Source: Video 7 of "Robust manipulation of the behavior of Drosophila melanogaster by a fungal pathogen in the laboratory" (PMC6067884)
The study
The authors isolated a strain of the fly-infecting fungus E. muscae ('Berkeley') from wild Drosophila, and study its infection of laboratory wild-type CantonS D. melanogaster. After a fly dies, stalks called conidiophores grow out through its cuticle. Each makes one spore, a primary conidium, which can be shot into the surroundings. Launched conidia are known to be surrounded by a sticky halo of material.

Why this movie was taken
It is part of the description of spore discharge. Fly cadavers killed by the fungus were mounted in agar so that they sporulated onto a clear surface in the camera's focal plane. The caption calls this surface a polystyrene petri dish lid; the methods say a glass coverslip. Single greyscale transmitted-light view, no fluorescent marker, 5x objective, captured at 18,000 frames per second (about 0.056 ms per captured frame) and played at 5 per second. The file contains repeated frames (about 16 of 53 are distinct). No printed clock. Scale bar 25 µm.

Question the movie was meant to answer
What, if anything, changes on the surface during filming, where, in what form and over how many frames?

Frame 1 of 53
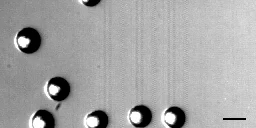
Entomophthora muscae has killed its fly, and it now spreads by throwing spores off the cadaver. Conidiophores emerge through the cuticle, and each carries one primary conidium at its tip. In this species pressure builds behind the closed septum until the conidium is fired by a water-cannon mechanism, at about 10 m/s at launch (PMC8588673). Cytoplasm ejected with it lands as a sticky halo, thought to cushion the spore, glue it down and keep it hydrated.

The cadaver and conidiophores are out of view here; only the landing surface is seen. At about 0.056 ms per captured frame, the experiment asks whether a conidium's arrival can be caught, and whether spore and fluid land together and then spread or settle.

At this moment the surface already holds seven rounded deposits, some cut off by the frame edge, about 25–30 µm across. They are most likely conidia that landed earlier. E. muscae conidia grown in another Drosophila species average about 28 by 23 µm (PMC5847158), so the spore could fill most of each outline, leaving room for only a thin coat of halo within it. The almost perfectly circular edges and lens-like refraction do suggest fluid rounded by surface tension over a spore that is bell-shaped in this genus, but spore wall and fluid cannot be told apart. The landing area between deposits is nearly bare, so a new arrival should stand out. A single frame cannot show whether discharge is still under way.

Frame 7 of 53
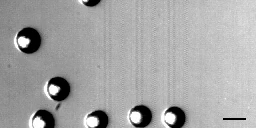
No conidium arrives in this interval. The seven deposits keep their outlines and positions, and the surface between them stays bare, with only flicker-level differences. Because the file repeats each captured frame about six times, this is a single step of about 0.06 ms, so the lack of a landing does not mean the cadaver has stopped discharging. Even a busy cadaver would probably leave most such short windows empty over so small an area.

The stillness fits conidia that landed earlier, with halo fluid that is no longer visibly spreading or recoiling. A freshly landed drop this small would probably be reshaped very quickly by surface tension, although thick cytoplasm could slow it. Slower changes, such as drying or gradual spreading, would not show over this time, so the halos could still be fluid. The interval therefore gives a baseline for recognising any new landing.

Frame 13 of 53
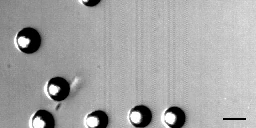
Something has now reached the bare surface beside one of the settled deposits, most likely a newly discharged conidium or its fluid caught in the act of arriving. A faint, oblique smear lies where nothing was visible in frame 7, so it appeared within one captured frame, about 0.06 ms. Its bright streak is about 18–20 µm long and 6 µm wide; with the darker flank beside it, the whole is nearly 30 µm long and about 17 µm wide. Growth or drying could not act that fast, but ballistic delivery could: at the roughly 10 m/s known at launch (PMC8588673), a conidium would cross the whole view within one captured frame, though it has probably slowed by the time it lands.

The smear is brighter on one side and darker on the other, as the deposits are, which suggests a refracting body. Its low contrast and soft edges fit a spore still moving or above focus, present for only part of the exposure. A thin film of cytoplasm just touching down is also possible, and this view cannot separate them. No domed droplet has formed yet. The neighbouring deposit keeps its outline, so there is no sign of a collision or merging.

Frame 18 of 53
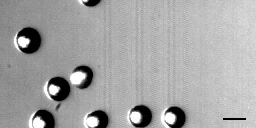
The fungus has delivered a new conidium: a sharply outlined, strongly refracting body about 25–26 µm across now sits beside the settled deposit. It replaced the smear in the next captured frame, about 0.06 ms later. It is at full size from its first clear view, so any fluid that helps form this outline arrived with the spore or within one captured frame of it, rather than seeping out later. Spore wall and fluid still cannot be distinguished.

The smear was probably the incoming projectile. Its long axis points roughly toward the new body, whose centre lies about 10–12 µm further along, and part of the smear's area is bare again, as expected if the spore swept obliquely onto its landing place. Fluid that touched down and was quickly drawn in remains possible.

The new deposit is not yet like its neighbours. Its outline is slightly irregular, and its bright patch is larger and reaches the edge instead of being ringed by dark. The spore may therefore still be tilting, or its fluid still deforming after impact; motion during the exposure could add to this look. The neighbour keeps its shape, showing no visible merging.

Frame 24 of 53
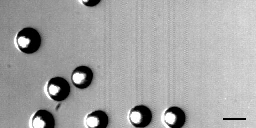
The newly landed conidium, with any fluid it carries, is settling into the form of the older deposits. Within one captured frame, about 0.06 ms, its irregular side has closed into a nearly circular outline. The bright patch that had reached the edge has shrunk by about 40% in area and is now ringed by dark. The opposite edge has not moved, so the deposit settles where it struck rather than bouncing, sliding or rolling away.

Surface tension may be pulling cytoplasm smooth around the spore. A water drop this size should respond within about 10 µs, so rounding over tens of microseconds would suggest viscous fluid or drag from the spore within. A spore tipping into its resting position, or the last of its fluid arriving just behind it, could look similar.

The deposit is about 25–26 µm across, within the range of the older ones, but it lacks the bright outer crescent along their edge, so its rim probably differs in shape or has not fully wetted the surface. No splash or spreading film is visible, and a gap of about 4 µm separates it from the nearby deposit.

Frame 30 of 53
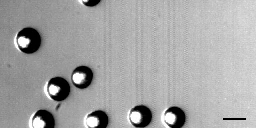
The newly landed conidium has almost stopped changing and stays stuck where it struck. Its outline and the narrow gap from the neighbouring deposit hold over one more captured frame, about 0.06 ms, and no further conidium arrives. Only the inner margin of its bright patch dims slightly, which may be the last of the settling but is close to the limit of this compressed recording. The marked reshaping after impact was therefore brief, and the landing energy has probably been lost to viscous flow in the cytoplasm and contact with the surface.

The deposit still differs from the older ones: it departs from a circle by about half a micrometre, with a slight flattening on the side away from its neighbour, and lacks their bright outer crescent. Surface tension alone should have rounded so small a drop of thin fluid by now, about 0.1 ms after its first clear view, so thick cytoplasm, a pinned edge or the spore itself may be holding this shape. Slower wetting could still make it resemble its neighbours, or it may simply carry less fluid; this interval is too short to tell.

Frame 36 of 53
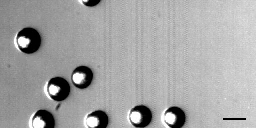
The newly landed conidium stays stuck and changes hardly at all over this interval, again a single captured frame of about 0.06 ms. Its outline and slight flattening on the side away from its neighbour persist, the gap between the two deposits stays open, and no other conidium arrives. The inner margin of the bright patch dims by another small step, which could be fading settling or the recording catching up.

Since its first clear view, about 0.17 ms has passed, with the marked reshaping confined to roughly the first third. The lasting flattening makes it less likely that the deposit is a thin, freely rounding drop. The shape is more probably held by the spore wall, a pinned fluid edge or very thick cytoplasm. The deposit has gained no bright outer crescent and has not widened, so if it is to come to resemble the older deposits, that must happen by wetting or spreading too slow to register here. It may also simply have landed with less fluid or in a different orientation.

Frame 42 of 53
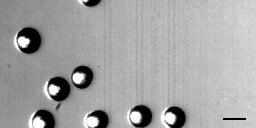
The newly landed conidium remains in place and unchanged, and no other conidium arrives over another captured frame (about 0.06 ms). Its slightly flattened outline, bright patch and gap from the neighbouring deposit all persist, and the bare surface differs only by flicker.

About 0.22 ms has now passed since its first clear view, with the marked reshaping confined to about the first 0.06 ms. No later fluid has landed on or around it, and no film has crept out from its edge. This supports the earlier reading that any halo cytoplasm came in with the spore, or no more than about a captured frame behind it, although a very thin film could escape this view. The conidium is therefore captured without visible rebound, which would probably help it stay on a fly it strikes, but nothing here pulls on it to test how firmly it is glued. Any further wetting towards the form of the older deposits must be slower than this recording can resolve.

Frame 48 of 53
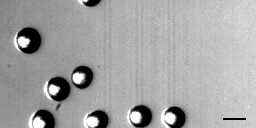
The newly landed conidium still does not visibly change over one more captured frame (about 0.06 ms). It keeps its slightly flattened outline and the gap from its neighbour, the older deposits hold their shapes, and the bare surface shows only flicker, so no second conidium has arrived.

About 0.28 ms has passed since its first clear view. Over the last 0.2 ms of that its centre has shifted by less than about 0.1 µm, so any remaining sideways motion is below about 0.5 mm/s, compared with metres per second at launch. Almost all of its sideways motion was therefore lost at impact, probably to viscous cytoplasm and contact with the surface. Motion straight off the surface is harder to judge, but the conidium stays equally sharp, so a rebound in that direction is unlikely. Its difference from the older deposits also persists, so any further wetting must take longer than this.

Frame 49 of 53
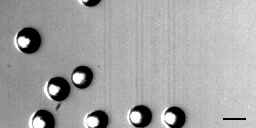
The new conidium and the older deposits show no change between these two frames, and no further spore lands. This is the same captured frame shown again, with the same grain in the background, so it cannot count as further evidence that the conidium is stable or that its fluid has stopped spreading.

The reading from the preceding frames stands: the conidium was captured where it struck, took very nearly its present shape within about 0.06 ms of its first clear view, and has not visibly rebounded or joined its neighbour. Whether viscous halo fluid, a pinned edge or the spore wall holds its slight flattening is still unresolved, because the fluid and the spore cannot be told apart in this view.

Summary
After *Entomophthora muscae* kills its fly, conidiophores fire conidia off the cadaver by a pressure-driven water cannon, and cytoplasm ejected with the spore forms the sticky halo (PMC8588673). This movie shows only the landing surface, so it records arrival, not launch. Each captured frame is repeated about six times, so the file holds nine captured frames, about 0.5 ms in all.

At first the surface holds seven older deposits, probably landed conidia, and nothing changes over the first two captured frames. In the third (file frames 12–17), about 0.11 ms in, a faint oblique smear appears beside one deposit. In the fourth (frames 18–23), a conidium sits there at full size. In the fifth (from frame 24) its outline has closed and its bright patch is ringed by dark. It then holds its place and outline for the remaining 0.22 ms, with only a slight, fading change inside the bright patch and no visible rebound, merging or second landing. Viscous fluid and contact with the surface probably absorbed the impact, but the fluid cannot be distinguished from the spore.

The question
One new body, almost certainly a conidium, lands on bare surface about 4 µm from an older deposit. Frames 1–11 show the site empty, frames 12–17 a low-contrast smear nearly 30 µm long with a bright streak about 18–20 µm long, and frames 18–23 a sharply outlined body. From frame 24 it is more rounded and keeps its size, about 25–26 µm. Arrival and marked reshaping occupy three captured frames; from the last empty frame to the closed outline takes three steps, about 0.17 ms.

The movie clearly answers what changes, where and how fast. It answers the form only partly. No separate splash or later film is seen, which fits the published conclusion from high-speed video that the halo lands together with the conidium (PMC8588673; probably not independent of this recording). But a separate halo is never resolved, and the outline is about the size of a conidium alone (averaging 28 by 23 µm in another Drosophila host, PMC5847158). In the companion launch movie, at 54,000 frames per second, the streak of conidium and trailing fluid clears within about two to three captured frames, roughly 0.04–0.06 ms. Fluid that far behind the spore could hide between two frames here. One landing cannot show what is typical.

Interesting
1. The new deposit lacks the bright outer crescent that the older deposits carry, and is less perfectly circular, although its size lies within their range of about 25–30 µm. Halo fluid may wet and round off slowly after landing, forming a broader foot. Moderately sure of the difference, unsure of the cause. Following single conidia from impact over seconds to minutes, with a side view, would test it.

2. The incoming smear's long axis points roughly toward the place where the conidium comes to rest, about 10–12 µm further on, so the spore probably swept in obliquely. The smear's clear part is narrower than the conidium, but that does not rule out a moving spore: in the launch movie the flight streak, which may include the jet, is also narrower (about 10 µm) than the conidium before launch (about 18 µm). Fluid touching first remains possible. Low to moderate confidence. Faster imaging with shorter exposures and a dye that separates cytoplasm from spore wall would decide.

3. The conidium stops without visible rebound and keeps a flattening of about half a micrometre. Viscous halo fluid may damp impact and help spores stay on moving flies, with the spore wall or a pinned edge holding the shape. Fairly sure of capture, unsure of mechanism. Compare landings of washed and intact conidia on glass and fly cuticle, then measure detachment force.

